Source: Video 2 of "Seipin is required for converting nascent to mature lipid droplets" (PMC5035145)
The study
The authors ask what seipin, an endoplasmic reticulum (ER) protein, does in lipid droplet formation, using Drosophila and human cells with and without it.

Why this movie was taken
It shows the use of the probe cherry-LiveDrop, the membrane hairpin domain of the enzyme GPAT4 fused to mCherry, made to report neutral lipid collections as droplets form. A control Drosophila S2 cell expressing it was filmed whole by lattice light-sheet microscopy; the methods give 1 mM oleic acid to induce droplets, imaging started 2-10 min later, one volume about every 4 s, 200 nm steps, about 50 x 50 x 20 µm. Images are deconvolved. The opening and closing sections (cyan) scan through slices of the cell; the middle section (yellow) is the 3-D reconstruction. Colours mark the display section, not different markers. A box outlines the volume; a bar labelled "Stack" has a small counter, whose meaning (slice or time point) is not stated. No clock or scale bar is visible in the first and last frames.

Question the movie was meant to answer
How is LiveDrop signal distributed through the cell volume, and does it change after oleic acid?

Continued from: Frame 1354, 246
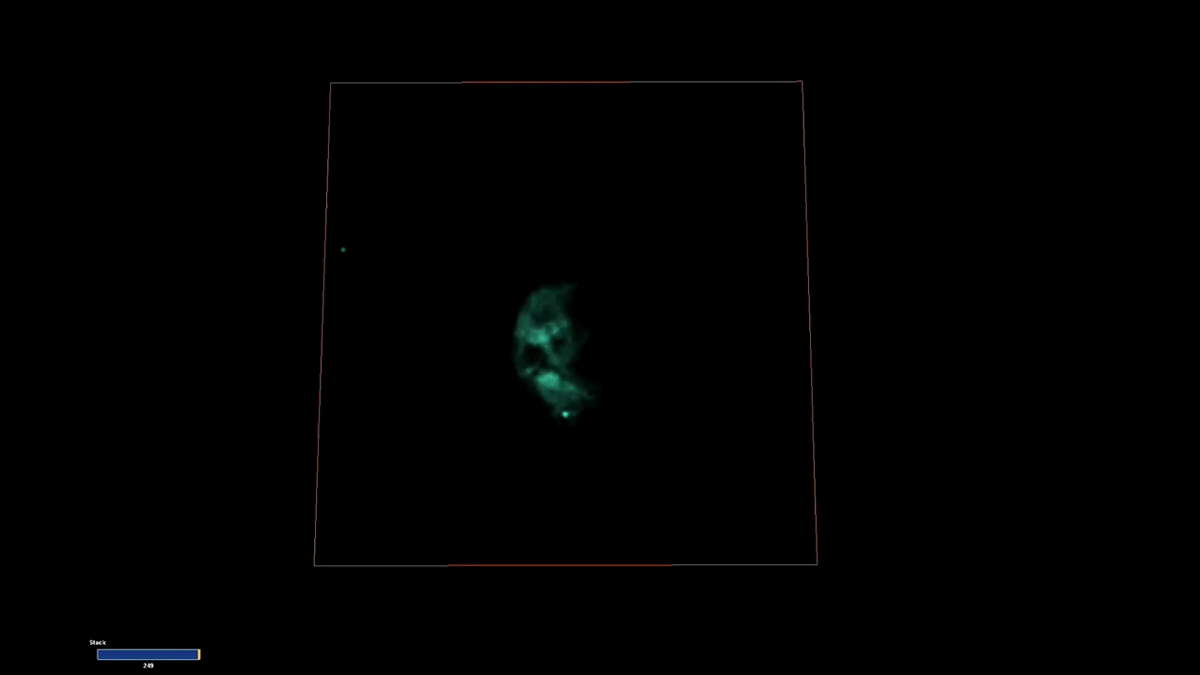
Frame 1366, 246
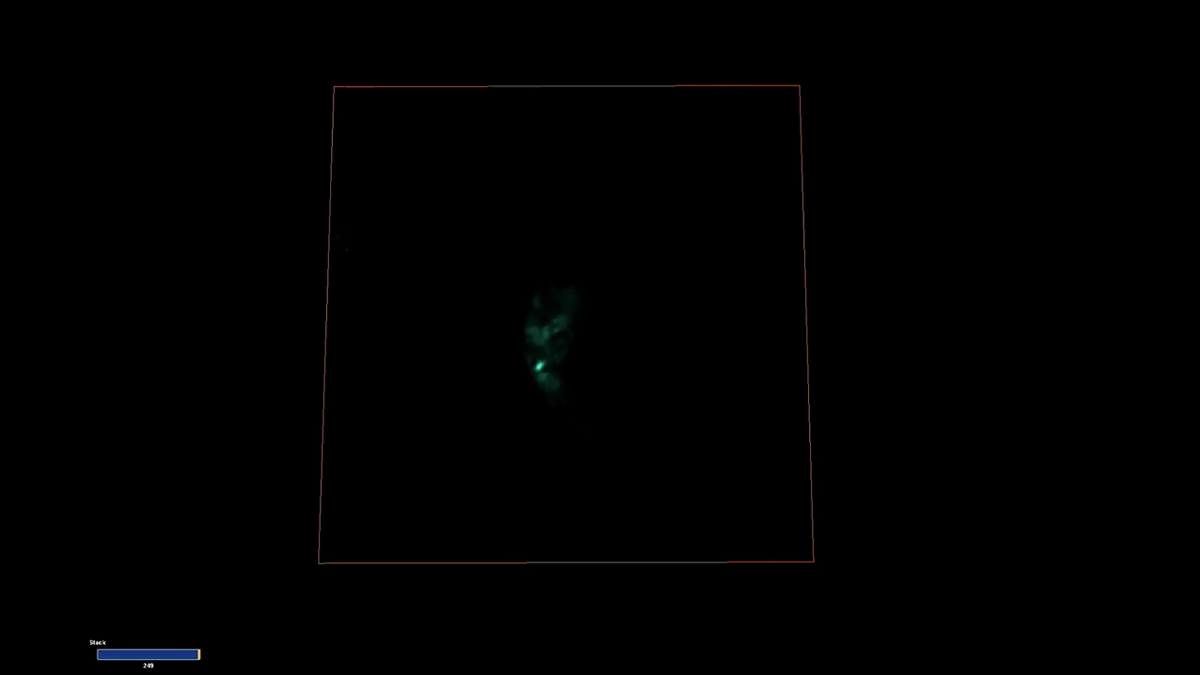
The ER is thinning toward the edge of the cell because the section is leaving the far cap; the counter still appears to read 249, so no network is being lost. LiveDrop dims far more than the volume outline, and the ER shrinks from one side first. A broad upper sheet fades to a veil while denser strands around the two probe-free spaces persist as patches, probably folds or sheet edges reaching closest to the plasma membrane.

Beside one of those spaces, a second compact LiveDrop spot comes into the section: it is elongated at first, then tightens and becomes the brightest structure left. It touches the ER throughout, so it may be a small droplet on peripheral ER or a membrane fold.

The marginal spot stays round at first, then appears on a short stalk, and narrows to a thin strand before vanishing. That could be a small droplet held on an ER tubule, since from other work new droplets stay joined to the ER, but a swollen tubule tip fits at least as well. It is therefore a weaker droplet candidate than I suggested. The separate point also shrinks and fades without any ER around it and remains uncounted.

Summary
The ER makes triglyceride from activated oleate. From other work, this lipid collects between the membrane leaflets and buds toward the cytosol, with seipin at the ER-droplet junctions. LiveDrop's hairpin can sit in the ER or on a droplet's monolayer. At counter 0, already some minutes after oleate, LiveDrop marks connected ER around a probe-free nucleus, with a few dense bodies and few isolated puncta. The counter marks volumes, at about 4 s each by the methods and 5 s by the clock of a companion recording of what appears to be the same cell. Fine spots appear beside the largest body by about 3 min (43), about five are clear there by 9-11 min (133), and the cell holds roughly fifteen near 12-15 min (178) and twenty-five near 15-18 min (221). They persist to about 17-21 min (249), when sections place several at fixed depths in ER and probably against the nuclear envelope. The largest body is probably a cluster of droplets present from the start, lying on dense ER; its knobbly look emerges as the view turns. Surrounding ER remains connected. The changes seen within each opening and closing scan are depth, not time.

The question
The movie answers this partly. LiveDrop is uneven through the volume: it fills connected ER and nuclear envelope, is concentrated in dense bodies and is absent from the nucleus and probable vacuoles (counter 0 sections and reconstruction). It then also marks scattered puncta, seen in the reconstruction at 133-221 and confirmed as real structures by sections at 249. The gain is probably real: the companion fixed view, covering one-third of the cell's depth, also goes from a few spots to about fifteen by 200. Counts are approximate because the view turns. Without a pre-oleate baseline, untreated cell or lipid stain, this movie does not show that oleate caused the change or that every spot is a droplet. In another control S2 cell of the same study, most LiveDrop puncta come to overlap the neutral-lipid dye BODIPY, which supports the droplet reading.

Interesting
1. The large body and the smaller one on the far side are both bright at counter 0 and both resolve into dark-centred rims, the latter including a ring about 1 µm across. They are probably older droplets, made before imaging; a control cell in the companion two-colour movie likewise starts with a BODIPY-positive cluster. Confidence is moderate, since vesicles or ER whorls are not excluded. Correlative electron microscopy and cells with lower LiveDrop expression would test this.

2. Spots appear first beside the large body, later densest around an ER patch near the cell edge. Some ER regions may favour droplet formation. Confidence is low to moderate, because turning exposes spots unevenly. Registering volumes and mapping first appearances against tagged seipin and a triglyceride-synthesis enzyme would help.

3. The spots stay separate and similar in size; their typical brightness rises by roughly a third to a half while their width does not. Lipid may be shared among many sites, each gaining probe while still near the resolution limit. Confidence is moderate for separation, low for growth, because depth and display also affect brightness. Tracking with a neutral-lipid dye, at varied oleate doses and with or without seipin, would test this.

